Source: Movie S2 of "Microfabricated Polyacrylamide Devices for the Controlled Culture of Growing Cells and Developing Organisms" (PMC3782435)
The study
The authors mould polyacrylamide hydrogels into simple devices that hold cells or small organisms against a glass coverslip while medium diffuses through the gel, and test them with bacteria, fission yeast and nematode larvae.

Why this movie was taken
It is the basic test with fission yeast, Schizosaccharomyces pombe, wild-type strain PT286 (h- ade6-M216 leu1-32 ura4-D18). Cells lie between a flat, unpatterned gel soaked in Edinburgh Minimal Medium and a glass coverslip, at 32°C, with no drug. Single panel, phase contrast, no fluorescent marker; 40X oil objective. The printed clock, read as hours:minutes, runs from 00:00 to 20:48, about 12 min per frame if evenly spaced; some frames may be repeats. Scale bar 20 µm. The main text cites Movie S2 for yeast in a microchamber, but the figure legend assigns it to the flat gel, and no chamber walls are visible in the first and last frames.

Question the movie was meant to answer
Do fission yeast cells grow and divide when held under a flat polyacrylamide gel, and how do colony area and arrangement change over time?

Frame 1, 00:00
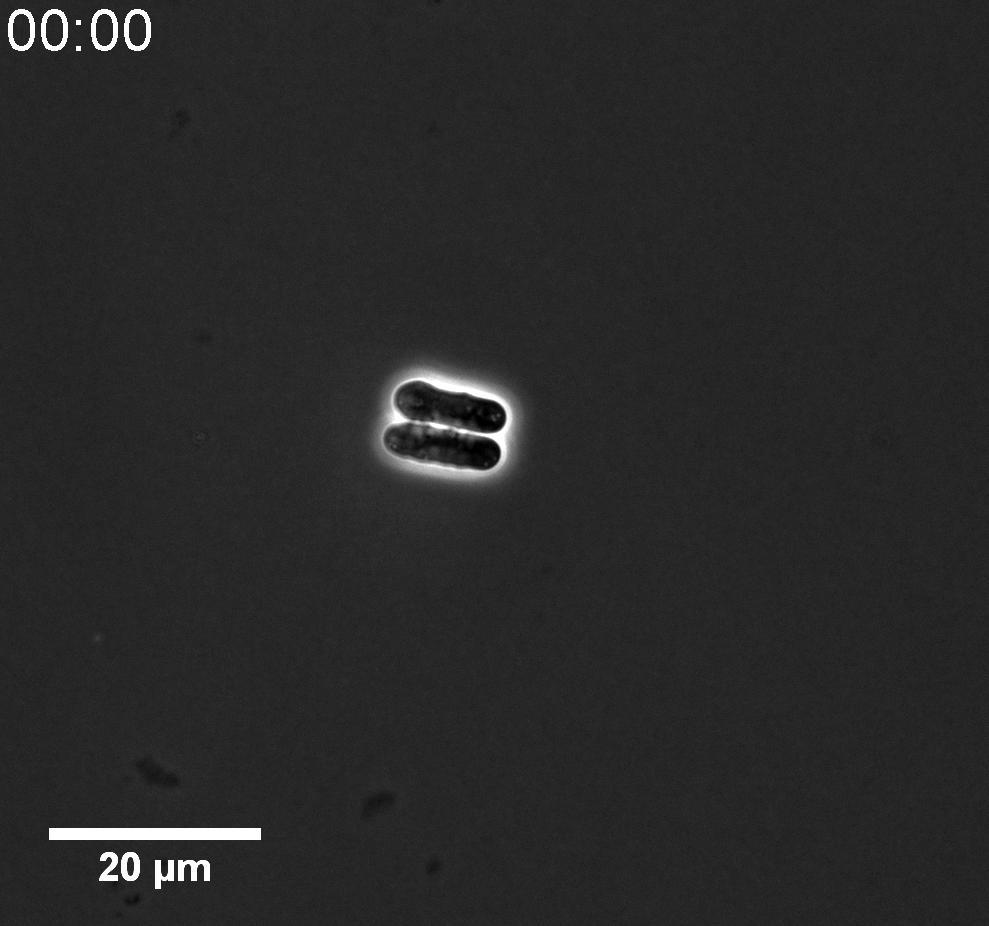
Fission yeast is a walled, rod-shaped cell that keeps a nearly constant width and grows only at its tips. From other work, turgor stretches the wall at the ends while Cdc42-directed actin cables deliver membrane and wall-building enzymes there. Growth begins at the old end, and the new end joins in during G2. At roughly 14 µm the cell enters mitosis, stops elongating, and builds an actomyosin ring and septum at its middle, whose digestion frees two daughters of about half that length. The experiment asks whether this cycle keeps running when nutrients must diffuse through the gel and the cells are pressed into a thin layer against glass.

The founders here are two rods lying side by side, each about 11 µm long and 3.5–4 µm wide, with rounded ends and no visible septum. That length suggests interphase, probably G2, with growth still to do before division. Their similar size and alignment would fit sisters that swung alongside each other after separating, but they could also be unrelated neighbours. Both are phase-dark with granular interiors, as expected of intact, dense cytoplasm, although one frame cannot show that they are growing. The upper cell is slightly bent and broader at one end. Open space surrounds the pair, so neighbours do not yet limit their expansion.

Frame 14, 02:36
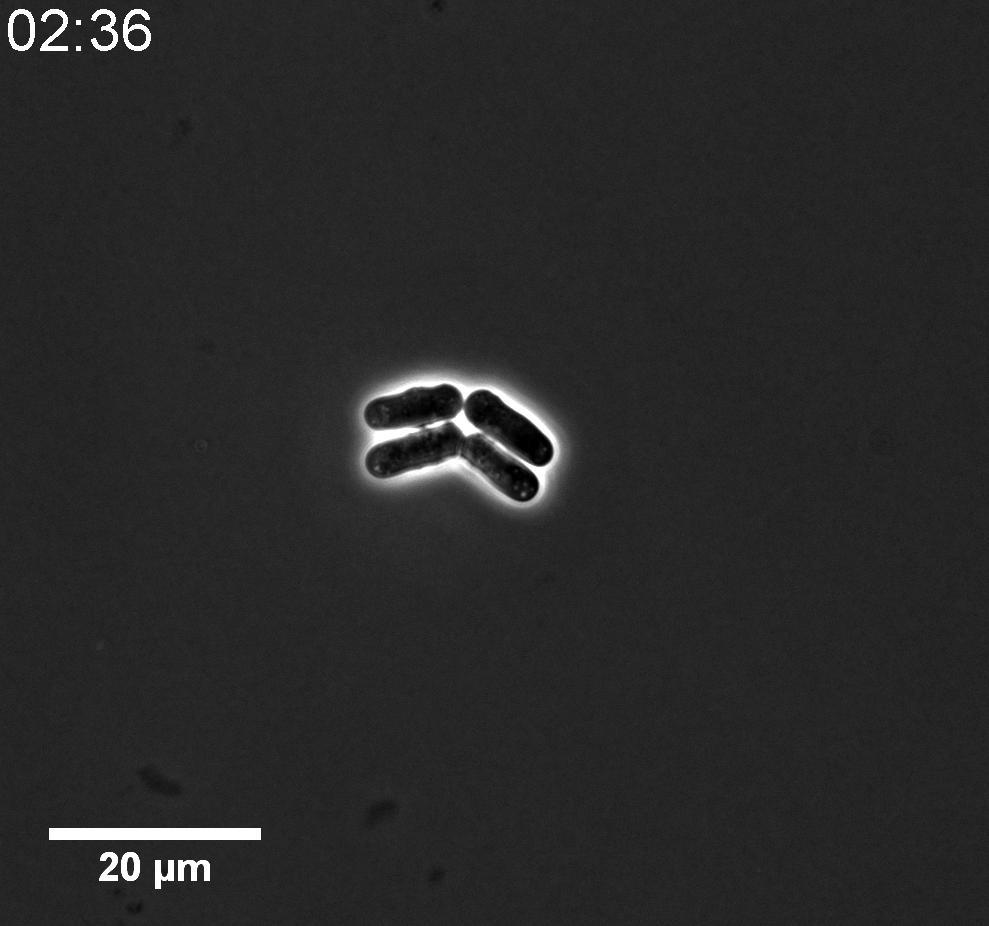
Both founders complete a division cycle under the gel, so medium is reaching them fast enough to support growth and cytokinesis. Each elongates at near-constant width from about 11 µm, the upper to about 14 µm and the lower to nearly 16 µm, before a septum crosses its middle. The upper cell leads: its septum shows at 01:36, its midpoint is notched by 01:48 and its daughters are apart by 02:00. The lower cell is septated only at 02:12, and its length has levelled off by then. This lag of roughly 40 minutes still fits sister founders but does not prove it, and the two cells evidently commit to division at somewhat different sizes.

The lower pair has now bent sharply at its septum, the daughters still touching there. In other work, glucanases digest the primary septum and surrounding wall while turgor pushes the new ends outward; wall giving way on one side first would make such a hinge. The upper daughters have turned alongside, probably through contact or adhesion. The four daughters are already about 9–10 µm long.

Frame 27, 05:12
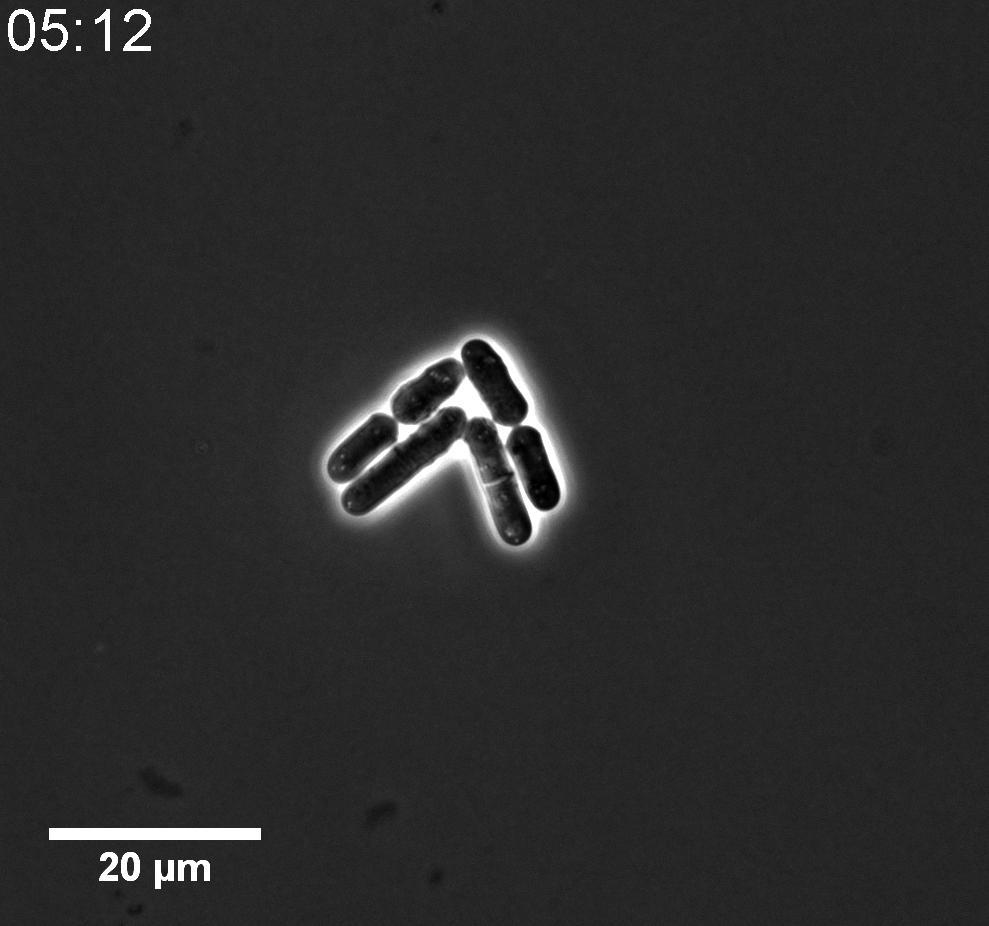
The four daughters run a second cycle, and the gel still does not hold them back. Each lengthens from about 9–10 µm at constant width, then the upper lineage, which divided first before, leads again. Its longer cell reaches roughly 14 µm, is septated at 04:36 and has split by 04:48. Its sister is septated by 04:48 and split by 05:12, giving about 2.8–3.2 h between separations, plausible for minimal medium at 32°C. One lower cell now has a clear septum at only about 13 µm, while its sister is about 14.5 µm with at most a faint midline. In other work, Cdr2 and Wee1 tie mitotic entry to cell size, with Pom1 restraining this pathway in small cells (PMC6524964); that control evidently leaves some spread here.

The colony sharpens into a chevron as sisters pivot about their touching new ends and the arms extend. Separation also pushes one upper daughter beyond the apex. Neighbours are thus starting to steer orientation, while free space still lets the arms spread.

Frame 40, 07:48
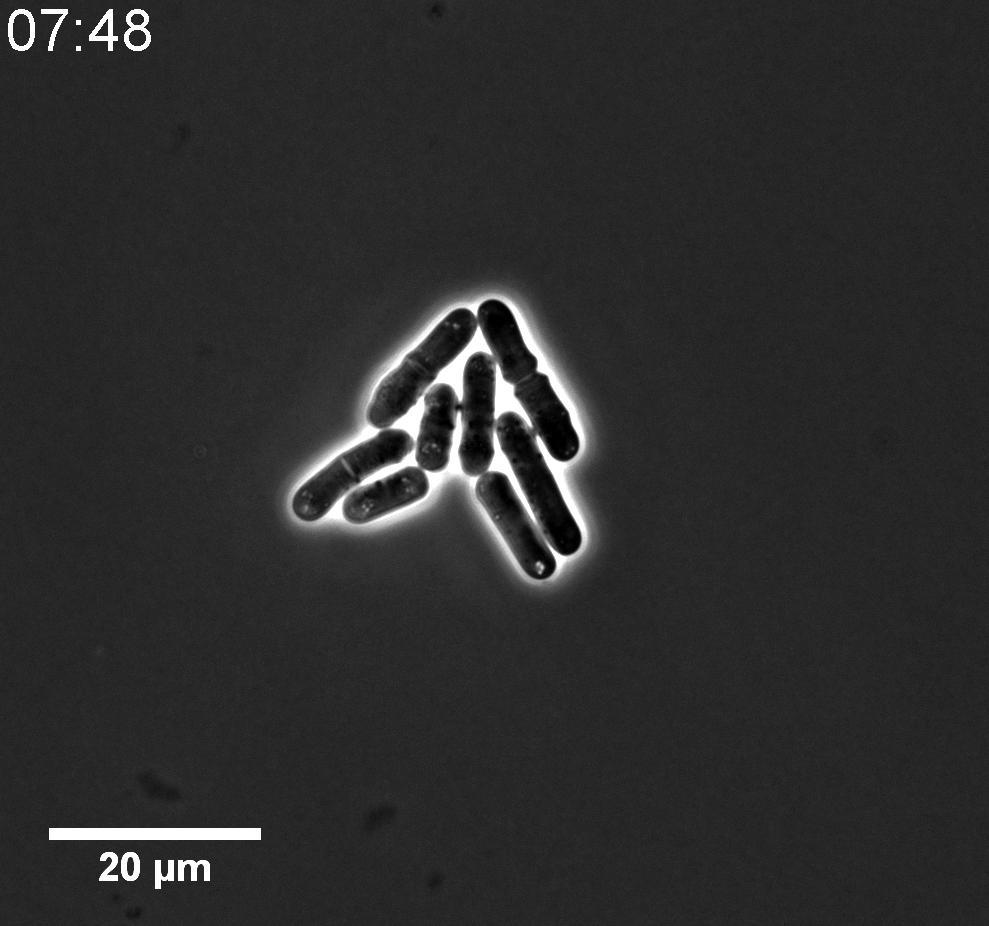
The colony completes its second round of division and the upper lineage enters a third, so growth under the gel continues, but no longer evenly. The septated lower cell splits by 05:36. Its longer sister, now clearly septated, follows by 06:00, making eight cells. Among the four upper-lineage cells, one at the apex is septated by 07:24 and deeply notched by 07:48. Two others now carry septa, at about 13–14 µm, and the fourth is about 14.5 µm with none visible.

The lower lineage diverges. From 06:00 one sister pair lengthens from about 8 to 11–12 µm, whereas the other pair stays near 8–9 µm. Faster neighbours lie right beside the slow cells, so general starvation is unlikely. Because both sisters lag, they probably inherited a shared problem from their mother, such as damage or faulty chromosome segregation, although local contact could contribute.

Elongating and separating daughters pivot at their contacts, turning two cells inward and partly filling the chevron while its arms spread outward.

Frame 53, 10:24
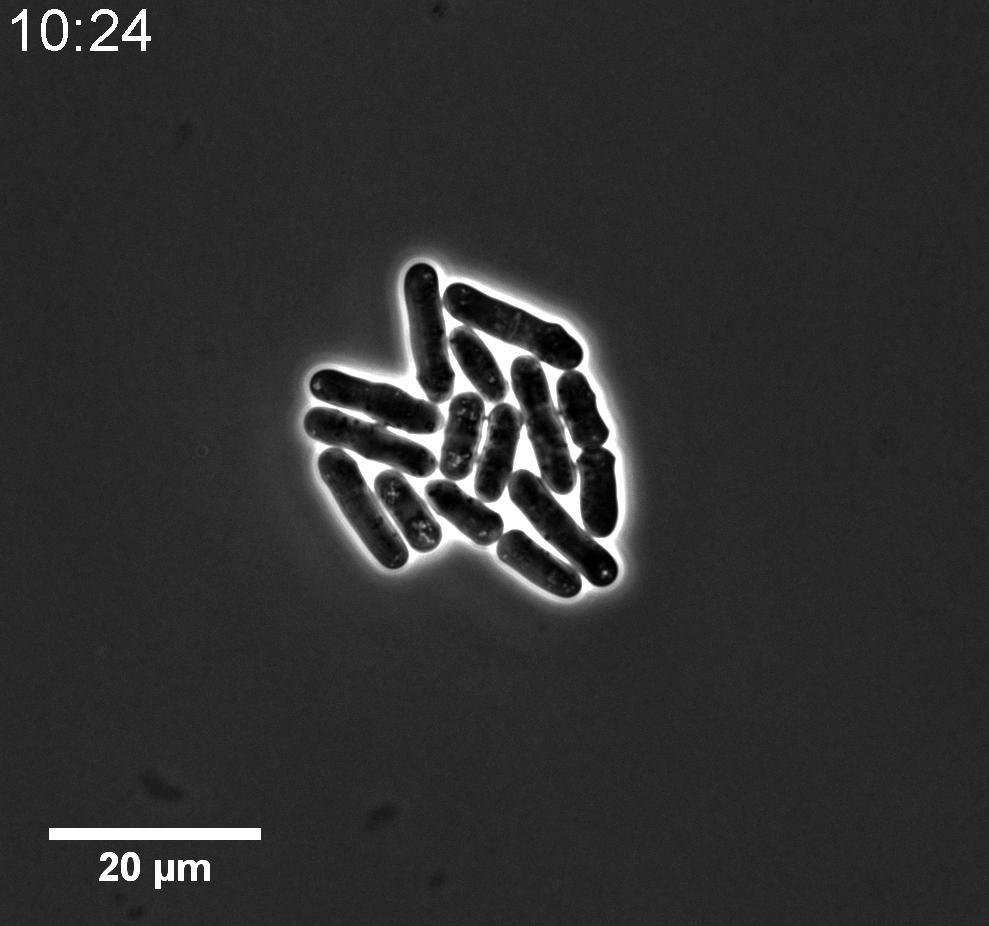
The colony completes its third division round, apart from two stalled cells, and begins a fourth, growing from 8 to 15 cells. The upper lineage finishes its divisions by 08:24. The slower lower-lineage pair septates at only about 13 µm and splits by 09:36 and 09:48, more than 4 h after birth. One cell born by 08:00 is septated by 10:00 and has split by 10:24, so fast growth persists under the gel; a near neighbour, at about 14 µm, shows a faint midline.

The two lagging sisters now look arrested: they remain about 8 µm long, unseptated, and accumulate phase-bright inclusions, possibly vacuoles or storage granules. They stay mostly phase-dark, so they have not obviously lysed. Their matching fate beside growing cells strengthens the case for an inherited defect, though its nature is unknown.

Growing cells push on neighbours and pivot after separation, most abruptly between 09:24 and 09:36, aligning side by side and folding the chevron into a compact patch. The cells remain largely in one layer, so growth spreads sideways between gel and glass.

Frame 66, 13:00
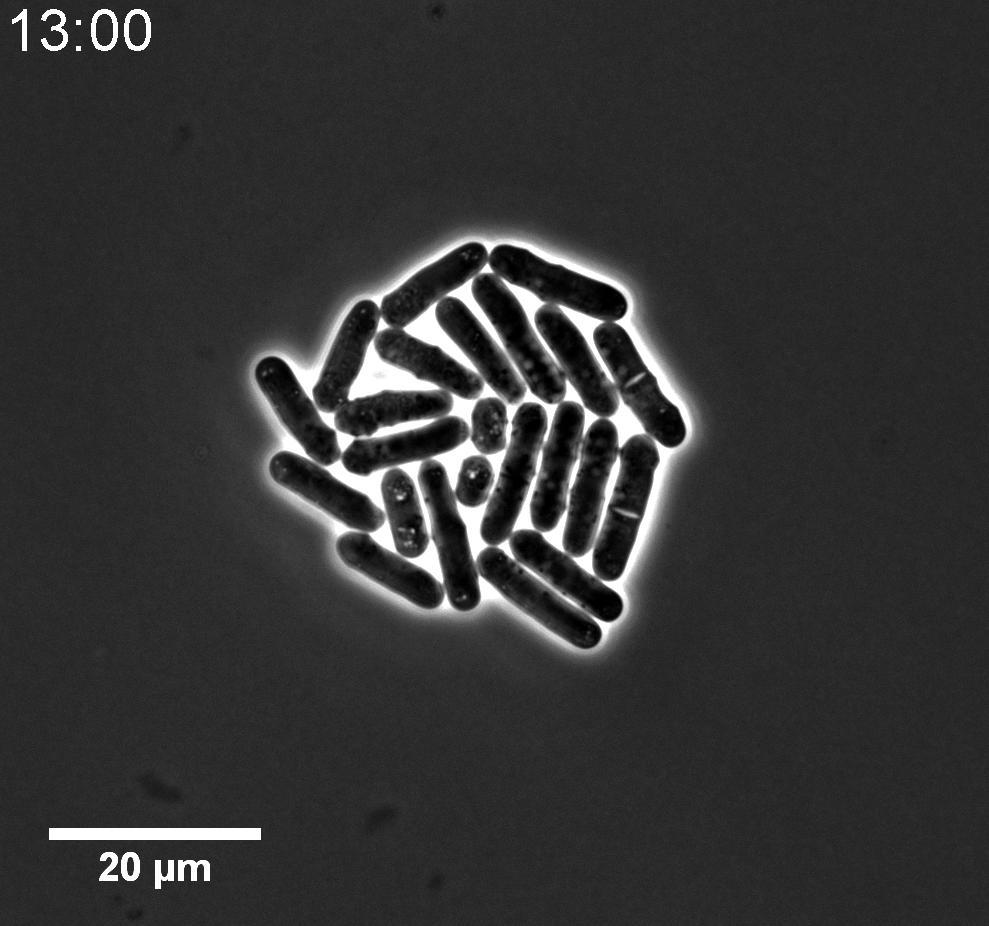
The colony passes through a burst of cytokinesis and then a growth phase, rising from 15 to 23 cells. Seven cells split between 10:24 and 11:36, showing that much of the population still shares the founders' timing. Their daughters then elongate, and the two sisters born by 10:24 both carry septa by 13:00 at about 13–14 µm. Septation about 2.5 h after birth shows no slowing under the gel.

One lagging sister divides, so my "arrested" reading was wrong for that cell. Bands cross her middle by 12:24 and give way only by 13:00, slower than in most neighbours, leaving two stubby cells under 5 µm long, about 7 h after her birth. Her division machinery worked without the usual elongation, perhaps because stress or damage slowed growth and lowered the division size; phase contrast cannot show whether both daughters received nuclei. The other sister remains about 8 µm, with large phase-bright inclusions.

Separating daughters swing outward, rounding the colony edge and opening an internal gap, while the interior packs into parallel ranks within a single layer.

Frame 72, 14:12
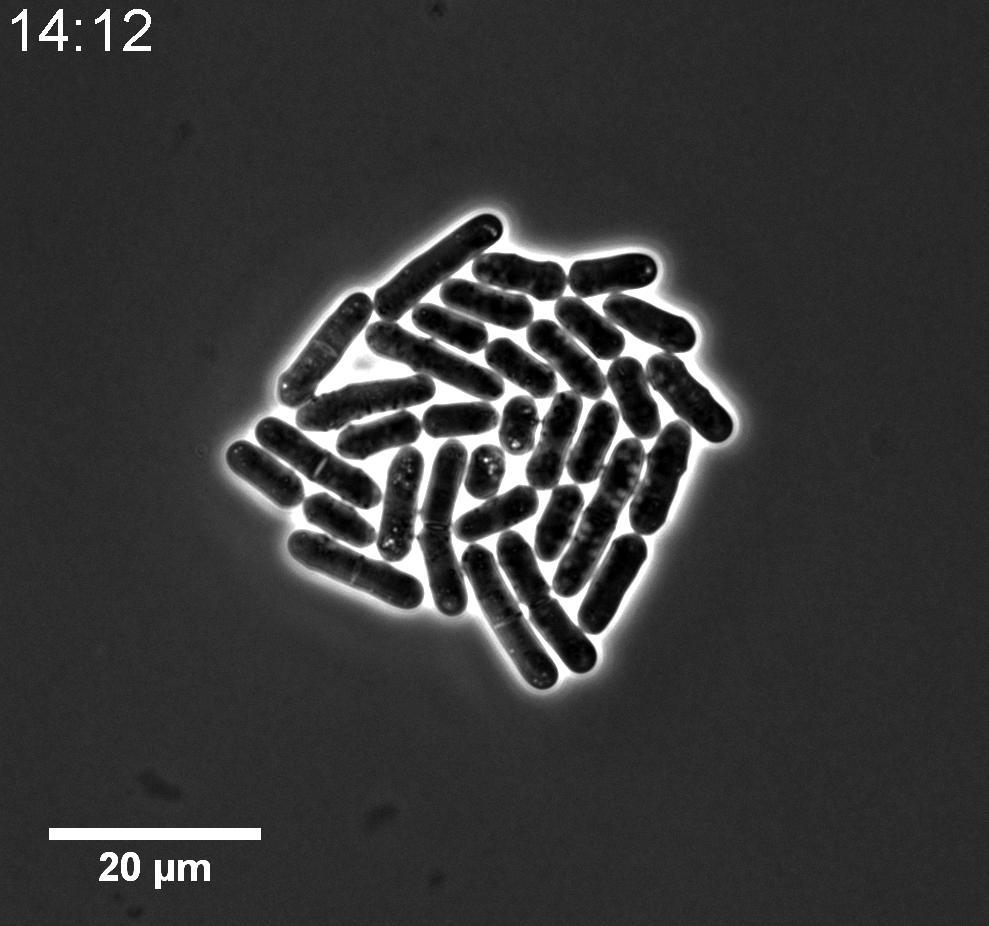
The colony's next wave of cytokinesis arrives on schedule, taking it from 23 to 33 cells as ten cells split, starting with the pair already septated at 13:00. It comes about 2.5–3 h after the burst at 10:24–11:36, so growth remains fast with no sign of nutrient limitation, even in the crowded centre. In the clearest cases the septum is visible for only about 12–24 minutes before separation, consistent with prompt septum digestion. Six more cells carry midlines, one already bent at its septum, while another reaches almost 16 µm without a clear septum.

The undivided lagging sister has resumed growth, lengthening from about 8.5 to 11 µm as its large phase-bright inclusions give way to smaller ones. "Arrested" was therefore wrong for both sisters; recovery from stress or damage now seems likelier than a permanent block. The two stubby daughters stay near 5 µm and granular.

Elongating cells and pivoting daughters push neighbours outward, widening the largely single-layered colony and narrowing its internal gap.

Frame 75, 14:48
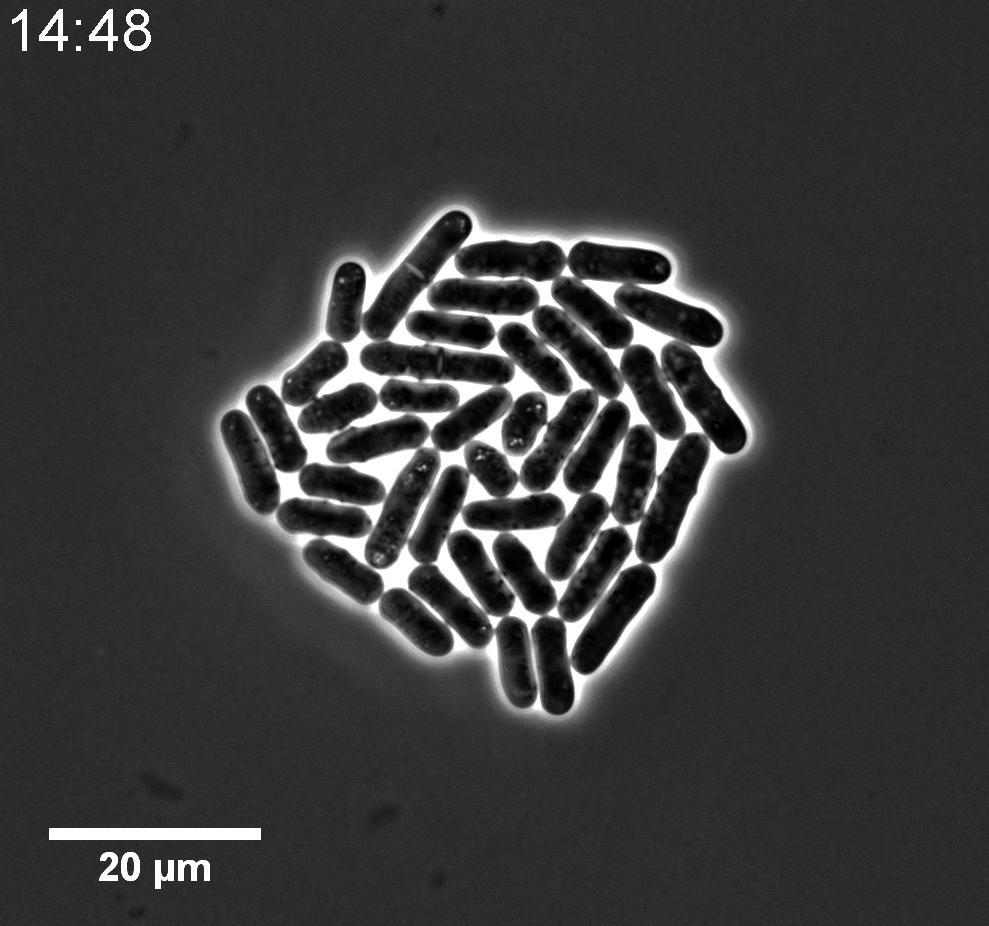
The colony nearly completes its fifth-round burst of cytokinesis, rising from 33 to 41 cells. All six septated cells split, along with a mother whose midline was not yet clear and the roughly 16 µm cell, which is septated by 14:24 and divided by 14:36. Three split by 14:24 and five more by 14:36; none follow by 14:48. Two late cells, about 14–15 µm long, now carry septa, so timing is still loosely shared.

Separation is rearranging the colony faster than elongation could. Within about 12 minutes daughters swing apart, neighbours rotate and the internal gap collapses. Turgor rounding out new ends as the septum gives way probably drives these sudden pivots, while contacts pass the motion on. The colony remains largely single-layered.

The lagging sister keeps elongating, to about 12 µm, still unseptated. The stubby daughters also lengthen slightly, to about 6 µm, which suggests both are alive and growing, though their nuclear content remains unknown.

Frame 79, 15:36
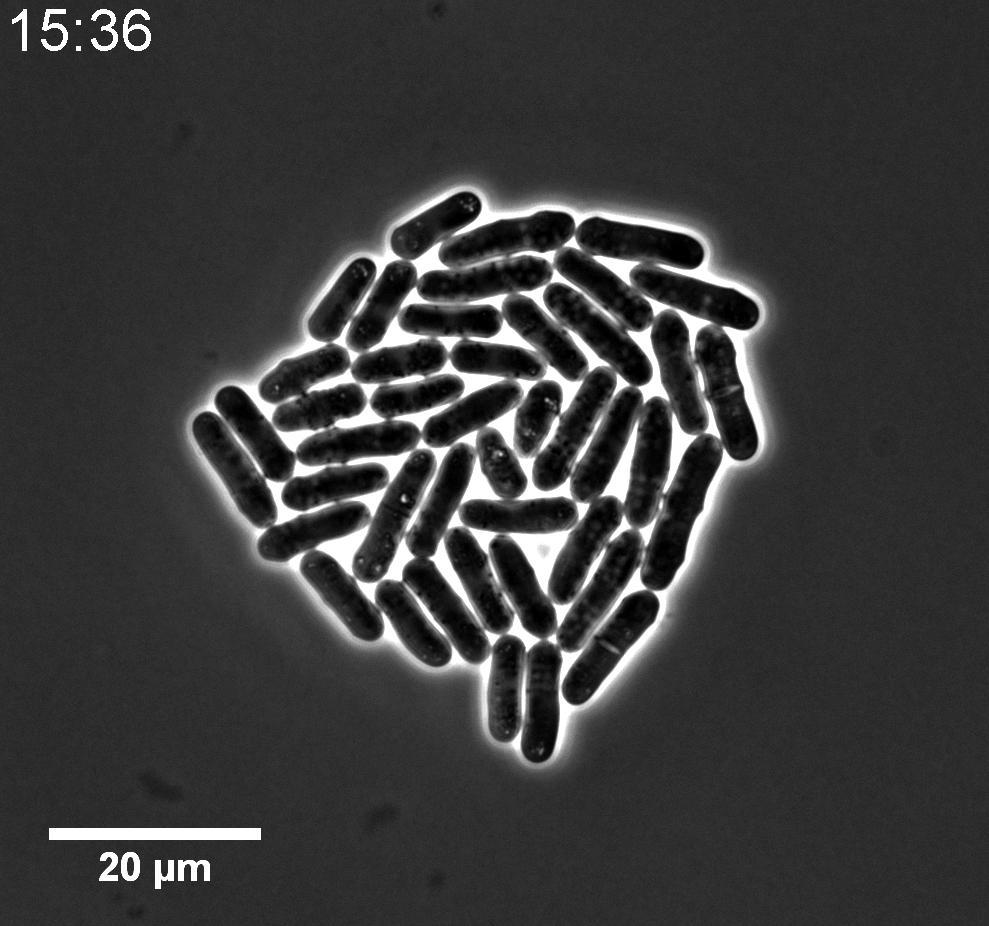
The colony finishes its fifth-round burst, then spends most of the interval in tip growth. The two remaining septated cells split by 15:00, bringing the count from 41 to 43, and none follow through 15:36. Most others lengthen at steady width; one upper cell goes from about 10 to 13 µm, so nutrients still support rapid growth. Two peripheral cells carry septa by 15:36, at only about 13–13.5 µm, probably opening the sixth round, while a 15 µm neighbour has no clear septum.

The lagging sister reaches about 13.5 µm, still without a clear septum. Its stubby nieces lengthen to about 7 µm, each tapering toward one end. That suggests polarized growth has resumed, perhaps through a narrower tip zone, and strengthens the case for recovery.

Elongating cells push the colony edge outward. One recently separated daughter swings sharply between 15:24 and 15:36, without dividing itself, so stored contact stress or weakening adhesion probably drives some late pivots.

